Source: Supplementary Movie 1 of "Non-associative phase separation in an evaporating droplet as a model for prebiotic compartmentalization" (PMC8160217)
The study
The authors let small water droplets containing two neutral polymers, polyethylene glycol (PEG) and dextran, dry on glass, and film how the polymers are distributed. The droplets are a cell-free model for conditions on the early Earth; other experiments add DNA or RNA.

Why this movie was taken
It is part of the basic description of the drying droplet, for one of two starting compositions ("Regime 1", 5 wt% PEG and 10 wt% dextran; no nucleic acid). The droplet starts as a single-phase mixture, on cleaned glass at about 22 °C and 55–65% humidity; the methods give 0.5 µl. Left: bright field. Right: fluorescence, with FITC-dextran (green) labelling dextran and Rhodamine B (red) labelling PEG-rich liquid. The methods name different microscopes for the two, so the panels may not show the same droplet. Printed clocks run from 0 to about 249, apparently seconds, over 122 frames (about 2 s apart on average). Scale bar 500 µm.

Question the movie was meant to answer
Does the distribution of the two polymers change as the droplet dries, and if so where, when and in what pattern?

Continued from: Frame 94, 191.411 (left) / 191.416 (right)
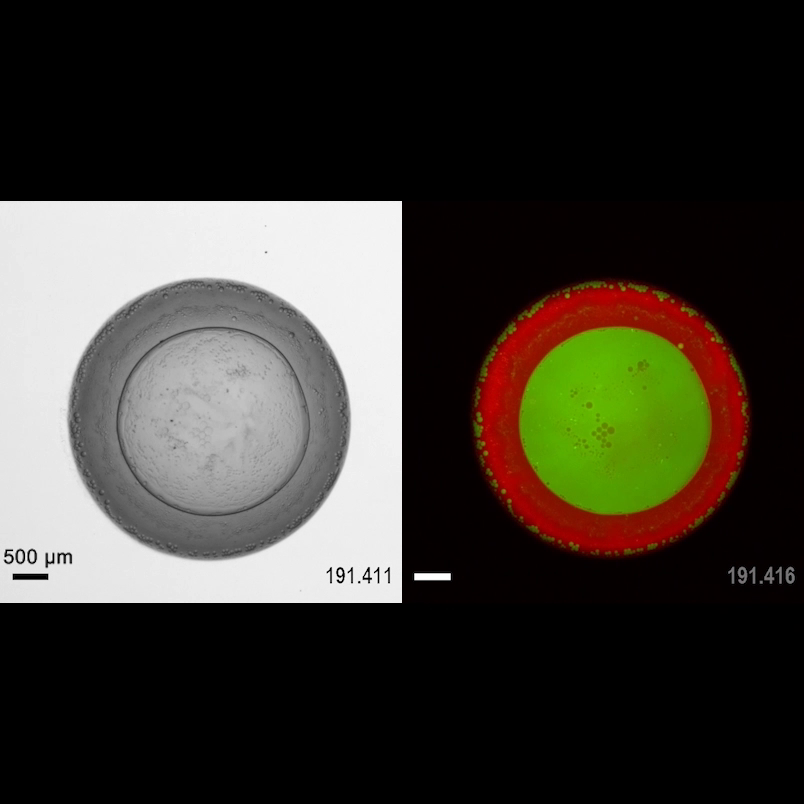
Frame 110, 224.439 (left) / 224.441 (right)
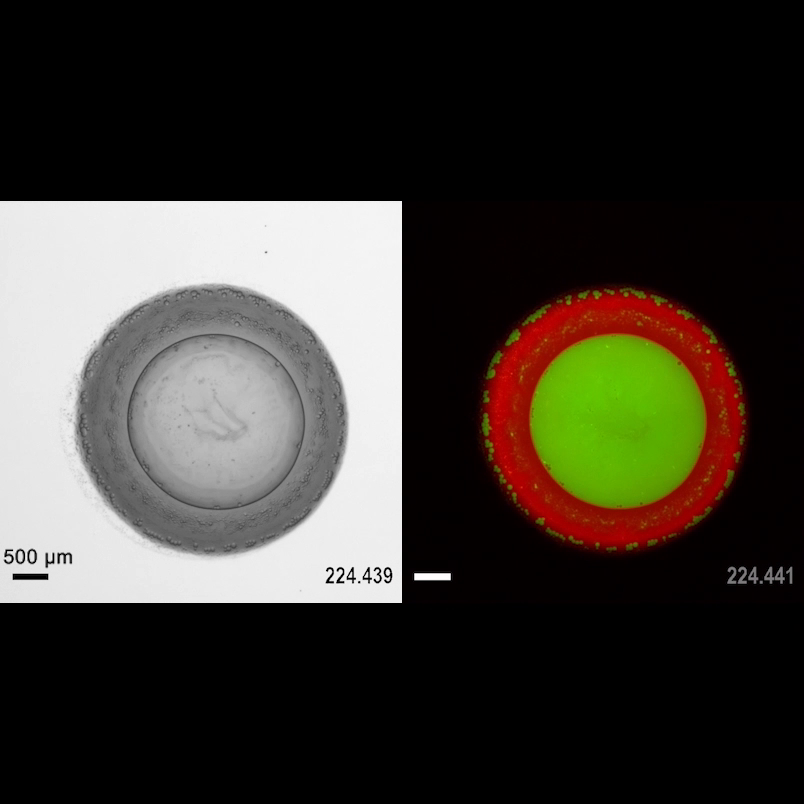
The dextran-rich pool finishes clearing its visible PEG-rich droplets, while the PEG-rich margin keeps demixing. Remaining central inclusions disappear in steps, mostly by 202 s, too quickly for slow ripening alone. They probably reach an interface and merge there, consistent with the proposed PEG layer above the pool. A faint Rhodamine B patch and, in bright field, a wavy fold survive near the centre; the fold contracts into a compact hook, perhaps as that layer drains or thins. A few small inclusions remain along the pool's boundary.

In the margin, FITC-dextran flecks grow larger and more numerous, strengthening the case for secondary demixing, and edge deposits gather into slightly fewer, larger clumps.

The pool narrows from about 2.7 to 2.5 mm and the drop from about 4.0 to 3.8 mm, so margin width barely changes. Retreat is again fastest at the left, about 0.1 mm. There, fine residue is visible outside the drop by about 196 s and then spreads to the lower left, so the retreating edge now does leave material behind; without clear fluorescence, its composition is uncertain.

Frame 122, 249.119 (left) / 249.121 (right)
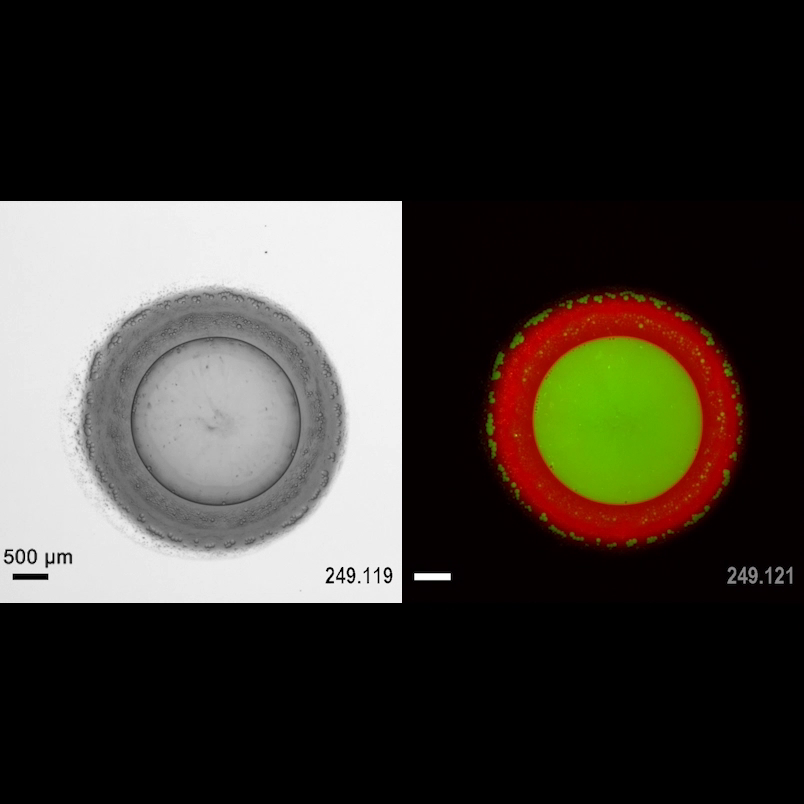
The drop settles toward a two-compartment arrangement, with a nearly uniform dextran-rich pool inside a PEG-rich ring. The central fold shrinks to a small remnant by about 240 s as the faint Rhodamine B patch over it fades, consistent with the last of the proposed PEG layer draining or thinning. Inclusions along the pool's boundary also dwindle, and a prominent one at the upper right vanishes between about 237 and 239 s, probably by merging with the adjoining PEG phase.

In the margin, FITC-dextran flecks become rounder, more discrete droplets, supporting secondary demixing followed by coarsening. Edge clumps largely keep their arrangement as they follow the contact line inward, so their coalescence is slow.

Pool and drop each narrow by only about 0.1 mm, with margin width barely changing. Residue thickens at the left and lower left and now also builds up at the top and bottom, but the glass at the right stays clean. Deposition thus tracks the long-term retreat of the contact line, which has been least at the right.

Overall, the movie answers yes: drying sorts the polymers from the edge inward, although its end is not a fully dried or equilibrated state.

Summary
PEG and dextran share water as one phase until drying probably concentrates them past their demixing threshold. The thin edge crosses first: faint dextran-rich patches at about 4 s become, by 14 s, a chain of about 35 bodies inside a PEG-rich margin. These bodies coalesce to about 16 by 49 s and seven by about 66 s, then join into a closed dextran-rich belt by about 90 s. Lobes of the belt flow inward carrying PEG-rich inclusions, fastest from the left and top, and the mixed core is consumed by about 158 s without visible microdroplets.

Inclusions in the pool roughly double in number by 183 s, then coalesce or disappear, mostly by about 202 s, probably by merging with PEG-rich liquid above or beside the pool. Meanwhile, fine dextran-rich droplets appear in the mid-margin from about 165 s. The drop narrows from about 5.5 mm at 14 s to 3.7 mm at 249 s, leaving residue outside its edge from the 190s onward, but not at the right, where it retreated least. It ends as a 2.4 mm dextran-rich pool within a PEG-rich ring, not fully dry.

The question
Yes, clearly for this drop: distribution changes from the edge inward. The frame at 14 s shows dextran-rich bodies at the rim, 82 s a near-continuous belt around a mixed core, 158 s a dextran-rich pool inside a PEG-rich ring, and 249 s secondary droplets in that ring. Bright-field boundaries match the fluorescence to within about 0.1 mm.

The exact onset is only partly answered. In the first two frames the drop moved between exposures, so the apparent dextran rim there is channel offset rather than sorting. The movie does not measure concentrations, height or water loss, so evaporation as the cause is inferred, and one recording cannot show reproducibility. The companion drop with the other starting composition also ends as a dextran-rich pool in a PEG-rich ring, but from separate droplets that fuse at its centre rather than a closing belt.

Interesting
1. Regularly spaced dextran-rich bodies surround the drop at 14 s. The pattern is certain; its cause is not. It could reflect coarsening or a surface-tension-driven flow instability. Tracer particles, a surfactant and different drying rates could separate these.

2. Compartments are nested but transient: PEG-rich inclusions enter with the lobes, multiply and are then mostly lost, while dextran-rich droplets form both along the outer edge, from early on, and later in the middle of the PEG margin. I am confident of the sequence, less of a PEG layer above the pool. Such turnover could repeatedly trap, mix and release solutes. Confocal side views and labelled RNA could test this, and halting evaporation would show whether the later demixing needs drying.

3. The dextran lobes close over the mixed core, which keeps sharp cusps instead of rounding. This suggests little core–dextran interfacial tension, with moderate confidence, since flow could also sustain cusps. From 101 to 126 s most specks in the core hardly move while lobe fronts advance 0.3–0.5 mm, so the belt may slide over still liquid or glass-bound specks. If tension is low, solutes might cross freely there. Photobleaching across the boundary would test exchange; depth-resolved particle tracking would measure inflow.

